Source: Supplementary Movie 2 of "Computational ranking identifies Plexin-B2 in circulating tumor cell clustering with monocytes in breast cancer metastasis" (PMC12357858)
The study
The authors study how breast cancer cells gather into multicellular clusters, a form in which tumour cells can circulate in blood, and test whether the transmembrane protein Plexin-B2 (PLXNB2) plays a part.

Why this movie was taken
It is one of a pair of clustering assays (Fig. 3b) comparing cells sorted by flow cytometry for high or low PLXNB2; this is the low/negative group, with no gene edited. The cells are from TN3, a patient-derived xenograft of human triple-negative breast cancer grown in mice. They were dissociated from primary tumours, sorted, seeded on a collagen-coated plate and imaged in an IncuCyte live-cell imager. Tumour cells carry luciferase 2-eGFP (L2G), so green marks tumour cells; it does not report PLXNB2 level. The paper does not explain the yellow-green glow at the right edge. Single panel; printed field 1.70 x 1.27 mm, scale bar 300 µm. No clock is printed and the frame interval is not stated; the paper discusses this assay over about 6-8 h. It counts two or more cells together as a cluster.

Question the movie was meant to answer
How does the arrangement of PLXNB2-low tumour cells, single or grouped, change or not change over time?

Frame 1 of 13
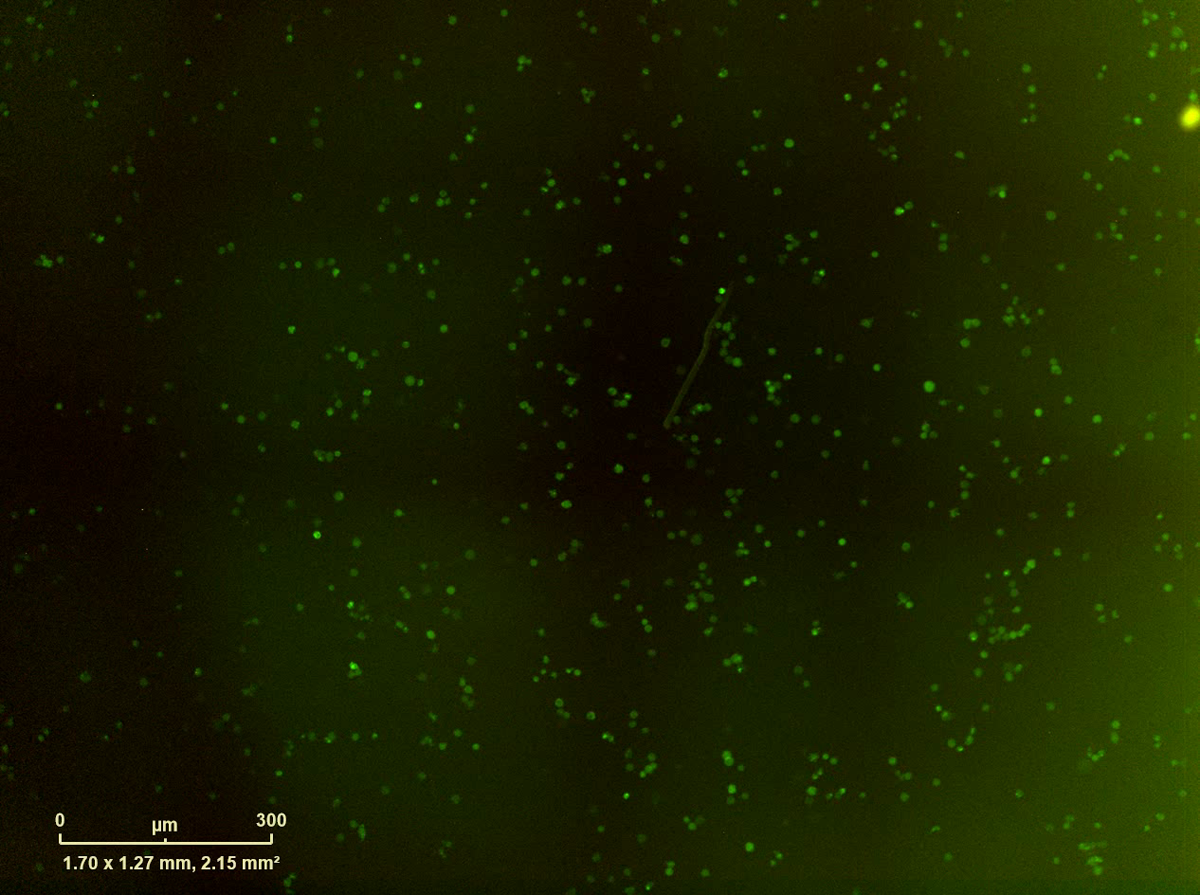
These are triple-negative breast cancer cells from a patient-derived xenograft, freshly dissociated, sorted for low or absent PLXNB2 and placed on collagen. Each has lost its tumour neighbours and must rebuild contacts. On collagen, such cells typically attach through integrins, then may spread, crawl, meet and hold on to one another through cell-cell adhesion molecules. In other work, tumour cells travelling as clusters seed metastases more efficiently than single cells. Plexin-B2 is a transmembrane receptor for semaphorins, and the assay asks how far cells with little of it aggregate. Only comparison with the PLXNB2-high group can link the outcome to PLXNB2, and because the cells were sorted rather than edited, they may differ in other ways too.

The population is now mostly dispersed. Hundreds of eGFP-positive cells, roughly 10-15 µm across, sit apart and rounded, as expected of cells that have barely spread. Some already touch in pairs, triplets and small loose groups, which count as clusters here. These could be chance neighbours from seeding, remnants of incomplete dissociation or early adhesions; one frame cannot distinguish them. The eGFP varies between cells, probably through reporter expression, cell health or focus, and says nothing about PLXNB2. These starting groups are the baseline for judging new clustering.

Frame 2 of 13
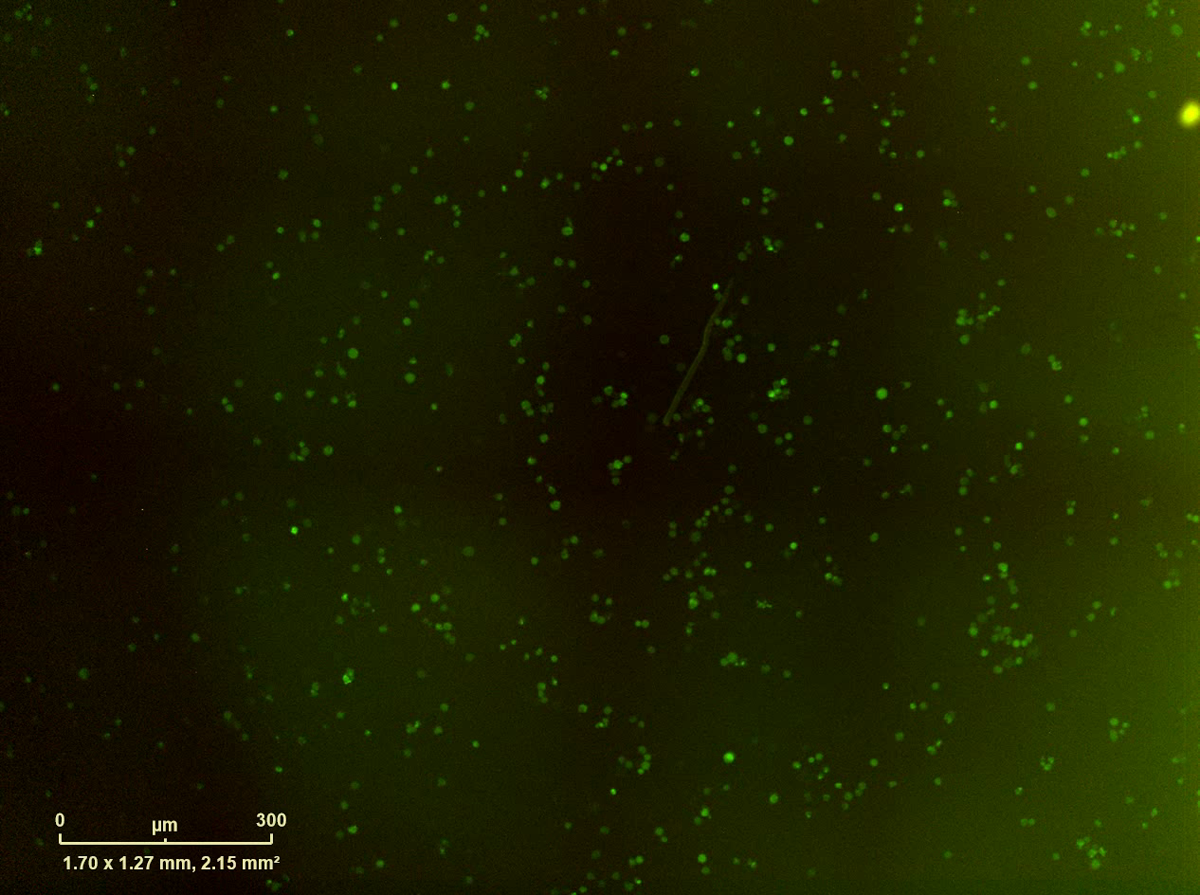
Many of these PLXNB2-low cells are still mobile on the collagen, and a few that were separate now touch. The rounded cells that moved 20-50 µm went mostly the same way, away from the glowing edge, and one large, bright cell shifted about 65 µm in that direction, although such jumps make identities uncertain. Others have barely moved, including a group of four or five just beside the fibre, and roughly a third of all cells lie within 7 µm of a previous position. A shared direction fits a slow drift of medium that probably carries weakly held cells while integrin-anchored neighbours stay put; cells crawling independently would be expected to scatter. The movers also remain round.

Mobility creates encounters. Below the fibre, where mainly spaced single cells lay, a small knot of about four cells now sits together, while an arched row of three near the glowing edge, already touching, has become a straighter chain. Whether adhesion molecules are holding these cells or they have merely collided depends on whether the contacts persist. Most cells remain single or in small groups, so net clustering is modest.

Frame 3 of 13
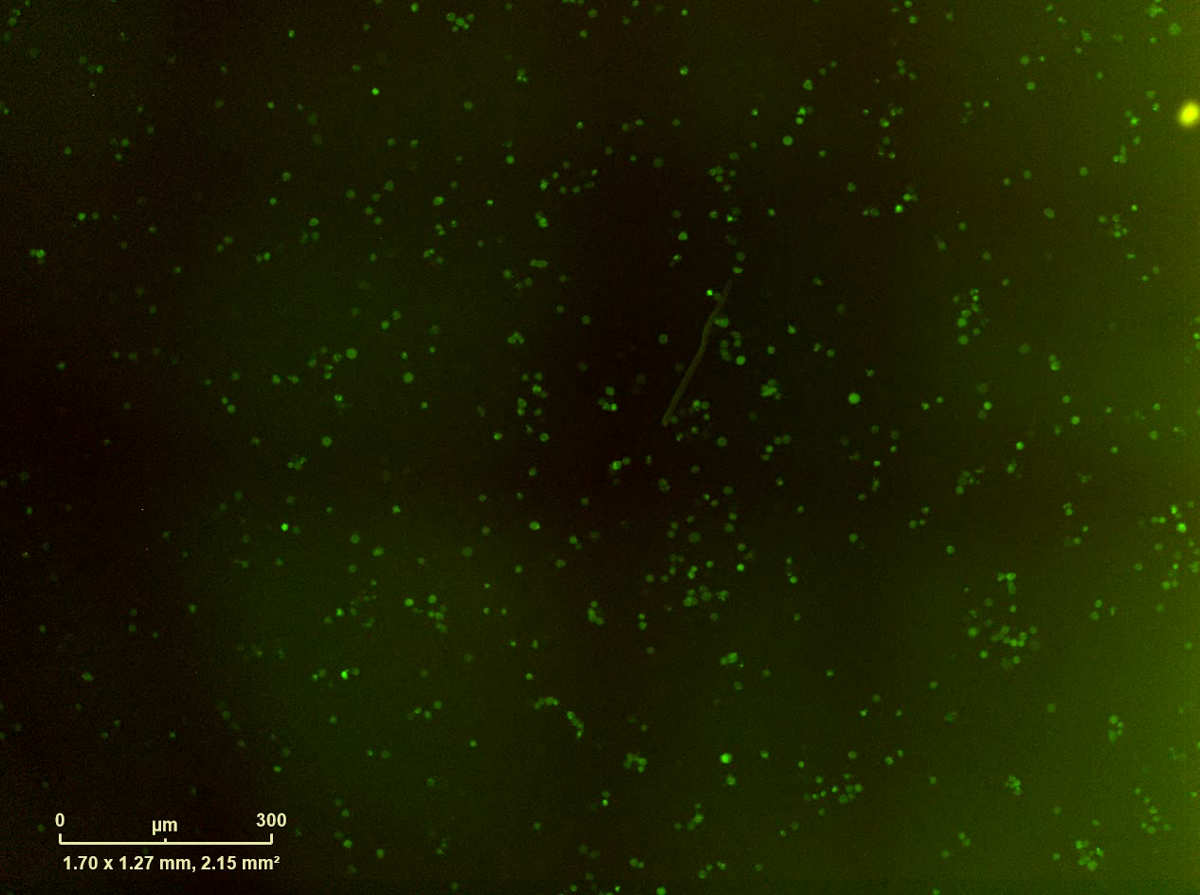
Some contacts in this PLXNB2-low population now look adhesive, because the cells stay together while their arrangement changes. The three-cell chain near the glowing edge has folded into a compact bend without coming apart, and the looser group to one side of the fibre has tightened into a small clump after shifting only about 10 µm. Such compaction suggests that cadherins or other adhesion molecules are holding the cells while cortical tension probably pulls them closer, although gentle flow could also rotate a linked chain. The knot below the fibre has persisted too, supporting more than a passing collision.

Other neighbours are less stable: a loose triangle of cells farther from the fibre appears to have opened up, so proximity alone does not secure a contact. The large bright cell has moved another 40 µm or so away from the glowing edge, the direction most displaced cells again share, and remains single and round, as expected of weak anchorage. These local gains are not a population trend. The share of cells with a resolved neighbour within 18 µm falls from about 28% to 22%, close to the 21% expected from chance positions at this density.

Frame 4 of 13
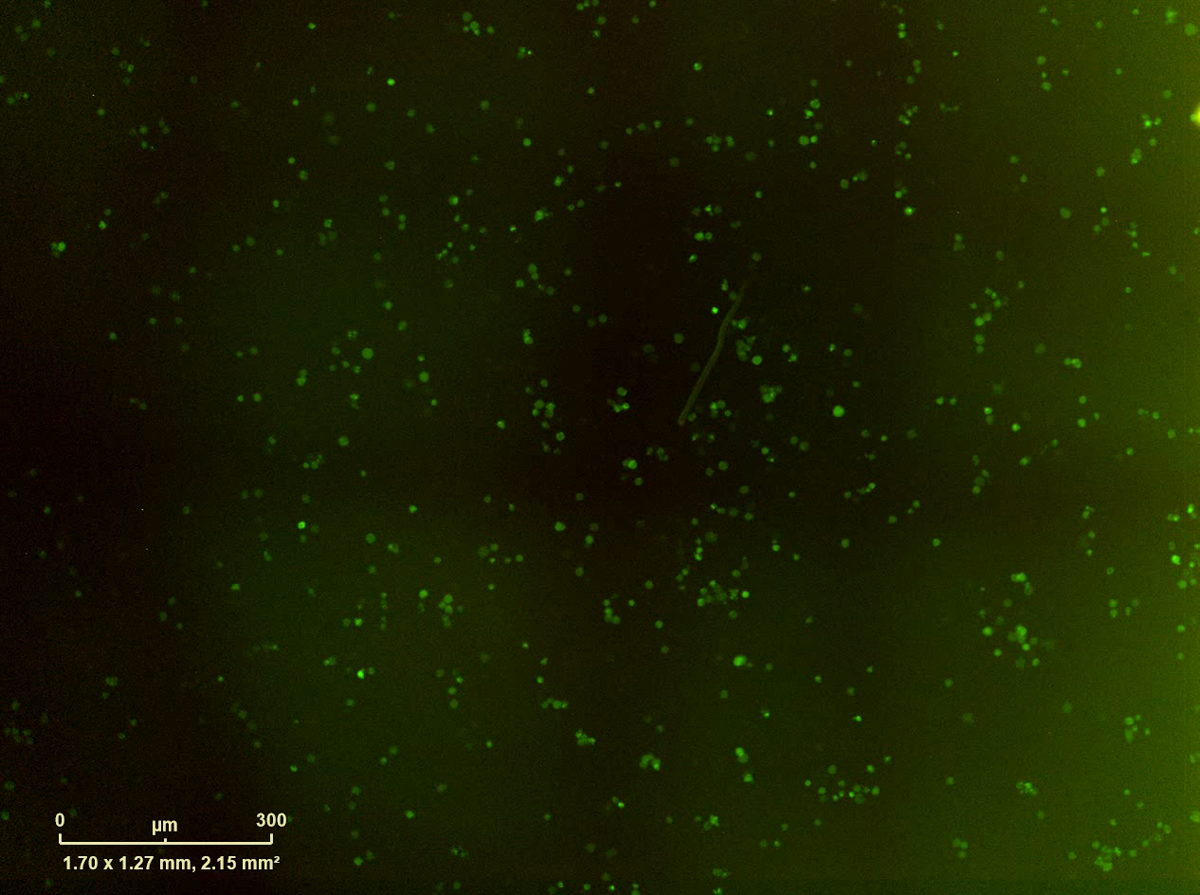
PLXNB2-low cells are still meeting and joining, but they also part, so aggregation remains local. One small group is compacting: well below the fibre, a touching trio about 29 by 14 µm has drawn into a shorter, brighter body about 26 by 17 µm, with its members no longer clearly separable. Adhesion backed by cortical tension would do this, although cells stacking on one another could look alike. Near the glowing edge, a cell formerly standing apart from a pair has come almost into contact with it, making a probable new triplet, and the folded three-cell chain beside it has rounded up further.

Most cells and the fibre shift together by roughly 23 µm, probably a stage offset rather than migration. Against that shared shift, the clump beside the fibre has travelled about 20 µm as a unit and stayed compact. Its cells are therefore probably bound more firmly to one another than to the collagen. The large bright cell has moved another 50 µm or so and is still single.

A looser group nearer the edge has opened into a string, which suggests its contacts were weak or its cells merely neighbours. Most of the population is still single or in groups of a few cells.

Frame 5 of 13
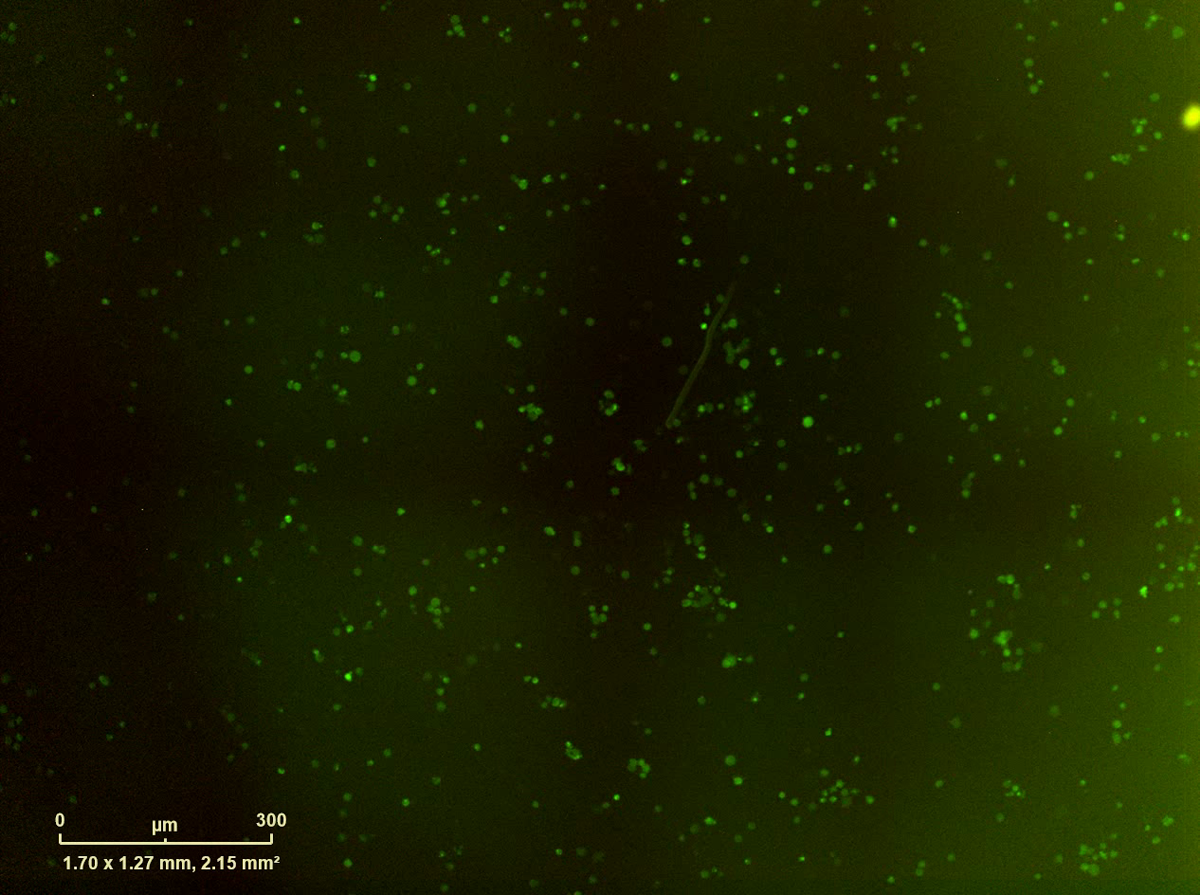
The PLXNB2-low cells keep rearranging within small aggregates, so some bonds tolerate movement without producing large clusters. After allowing for another shared shift of about 20 µm, which also brings the glowing object into view, the trio near the glow has closed into a touching triplet, supporting the join suspected earlier. A pair farther from the edge has also drawn into contact.

The chain I described as progressively rounding up now lies lengthwise in a new direction and may have gained a cell. Its compaction was therefore not steady, and rotation by flow may explain its shape changes as well as cortical tension. Its cohesion still favours adhesion. The clump beside the fibre again moves as a unit, by roughly 20 µm.

Elsewhere, a pair has opened slightly, and a loose string has rearranged into a straighter file while losing a neighbour. The large bright cell drifts by about 25-30 µm and remains single, as do most cells.

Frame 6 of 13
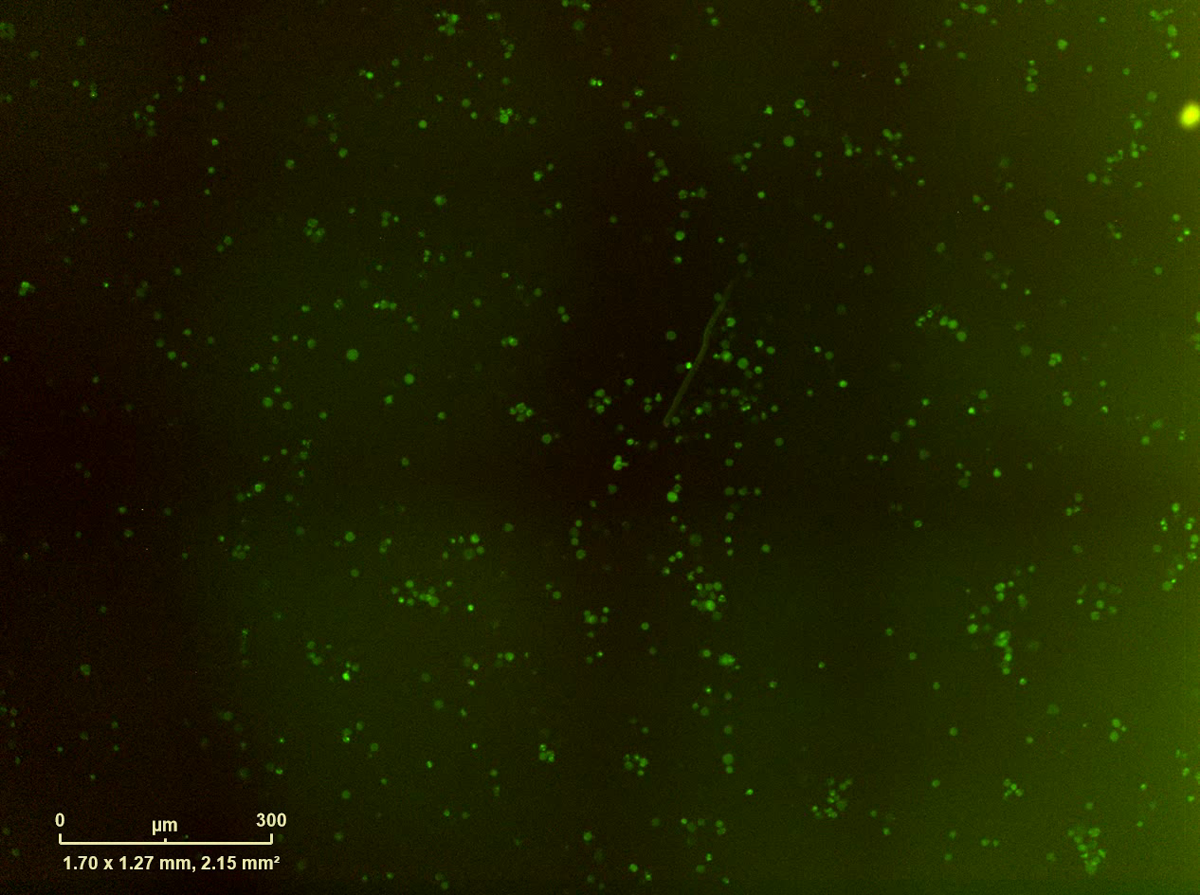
PLXNB2-low cells redistribute more in this interval than before, and a large loose group assembles beside the fibre: cells within 60 µm of its centre rise from about 7 to 16, taking in the clump that loosened there. Across the field, cells with at least four neighbours within 35 µm roughly double, from about 18 to 36. This is crowding before it is adhesion, because visible gaps separate many members.

The fibre and the shared cell positions barely shift, so stage offset cannot explain this. Many rounded singles have moved too far to match with confidence, including the large bright cell. The cells in the PLXNB2-high movie also match worst at this step, so a disturbance or longer gap common to both wells is likelier than a change peculiar to these cells. Medium movement probably contributes, though displaced cells share a direction less clearly than at first.

Several compact groups persist below and beside the fibre, probably through adhesion and greater total grip on collagen. The large aggregate below the fibre has drawn in from about 75 to 47 µm across.

Weaker contacts gave way: a row of about four cells is no longer where it was, and near the glow the triplet has opened, so that join was transient. Most cells are still outside any group.

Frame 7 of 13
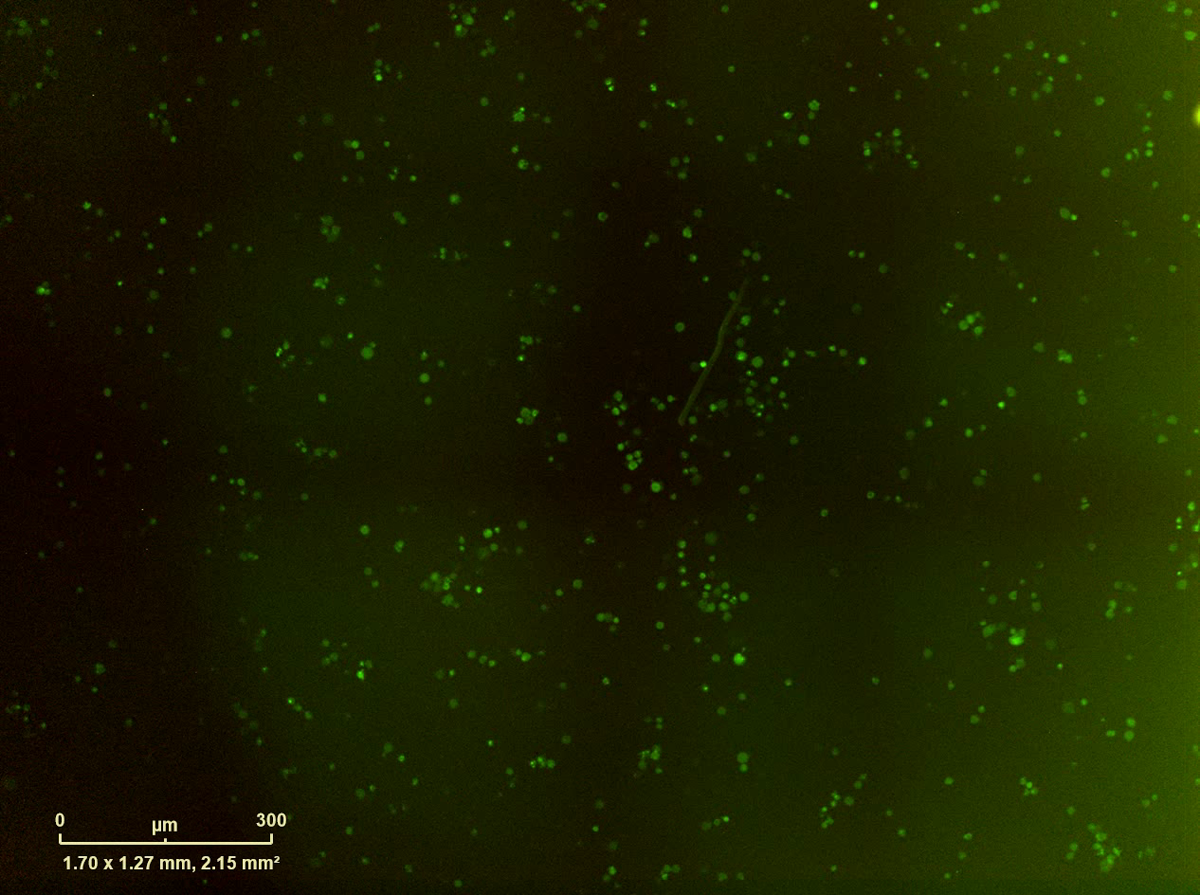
PLXNB2-low cells already in contact are consolidating, while weaker groups come apart. About 20 µm of this interval's displacement is shared with the fibre, so it is stage shift. Allowing for that, a row of three larger cells between the fibre and the glowing edge has folded into a tight clump, apparently with a dimmer fourth cell. Staying joined while changing shape again favours adhesion, with cortical tension or gentle flow bringing the free ends together. The compacting group well below the fibre goes further: it is now one nearly round, brighter body about 19 by 17 µm, down from 24 by 17 µm, whose members can no longer be told apart. Compaction under cortical tension would produce this, though overlapping cells cannot be excluded. A compact triplet and a mismatched pair nearer the glow hold their arrangement.

Near the glow, one small trio has spread into separate cells and its neighbour is reduced to a pair, so touching there was not secure bonding. A bright single cell to the glow side of the fibre has moved about 30 µm toward a pair without reaching it, still round and so probably drifting rather than crawling.

The aggregate below the fibre looks looser than before, so its earlier drawing-in was not steady compaction. Most cells remain single or in small groups.

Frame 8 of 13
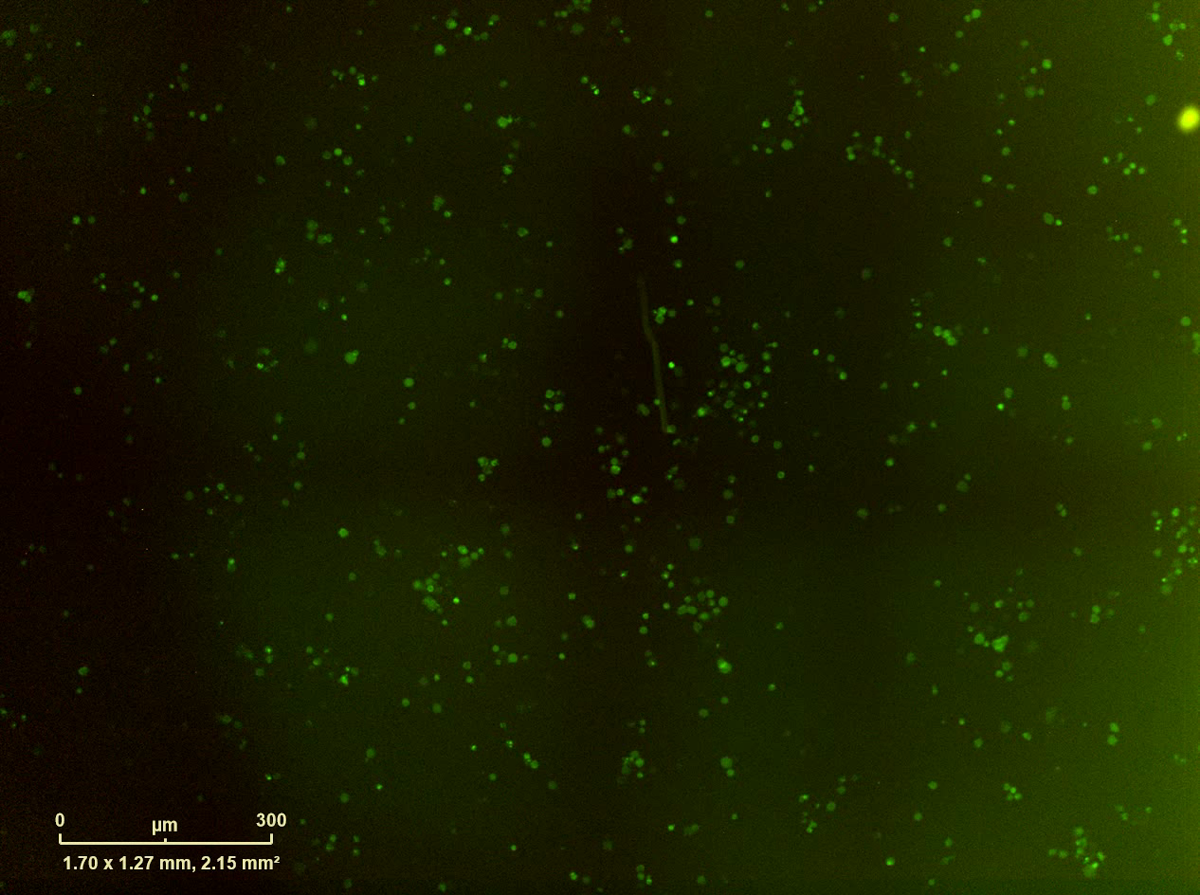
The PLXNB2-low cells keep a few cohesive groups through another disturbance, but cohesion is not turning into larger clusters. After allowing for roughly 23 µm of shift shared by many cells, the tight triplet and the mismatched pair between the fibre and the glowing edge remain joined. Beside them, the folded clump has straightened back into a row of three touching cells about 10-15 µm farther along. Its folding was therefore reversible, which suggests a flexible adhesive chain bent by flow more than steady compaction by cortical tension. The rounded body well below the fibre stays in one piece but is oval again, so it too can still deform.

The fibre has swung by about 35 degrees around its lower end, so it is only loosely held. Its swing makes local medium movement a likely cause of the displacements around it, where the file of single cells has broken up, although the displaced cells across the field share no clear direction.

Near the glow, a pair appears to have gained a third neighbour, but earlier joins there reversed. Most cells remain round, single or loosely grouped.

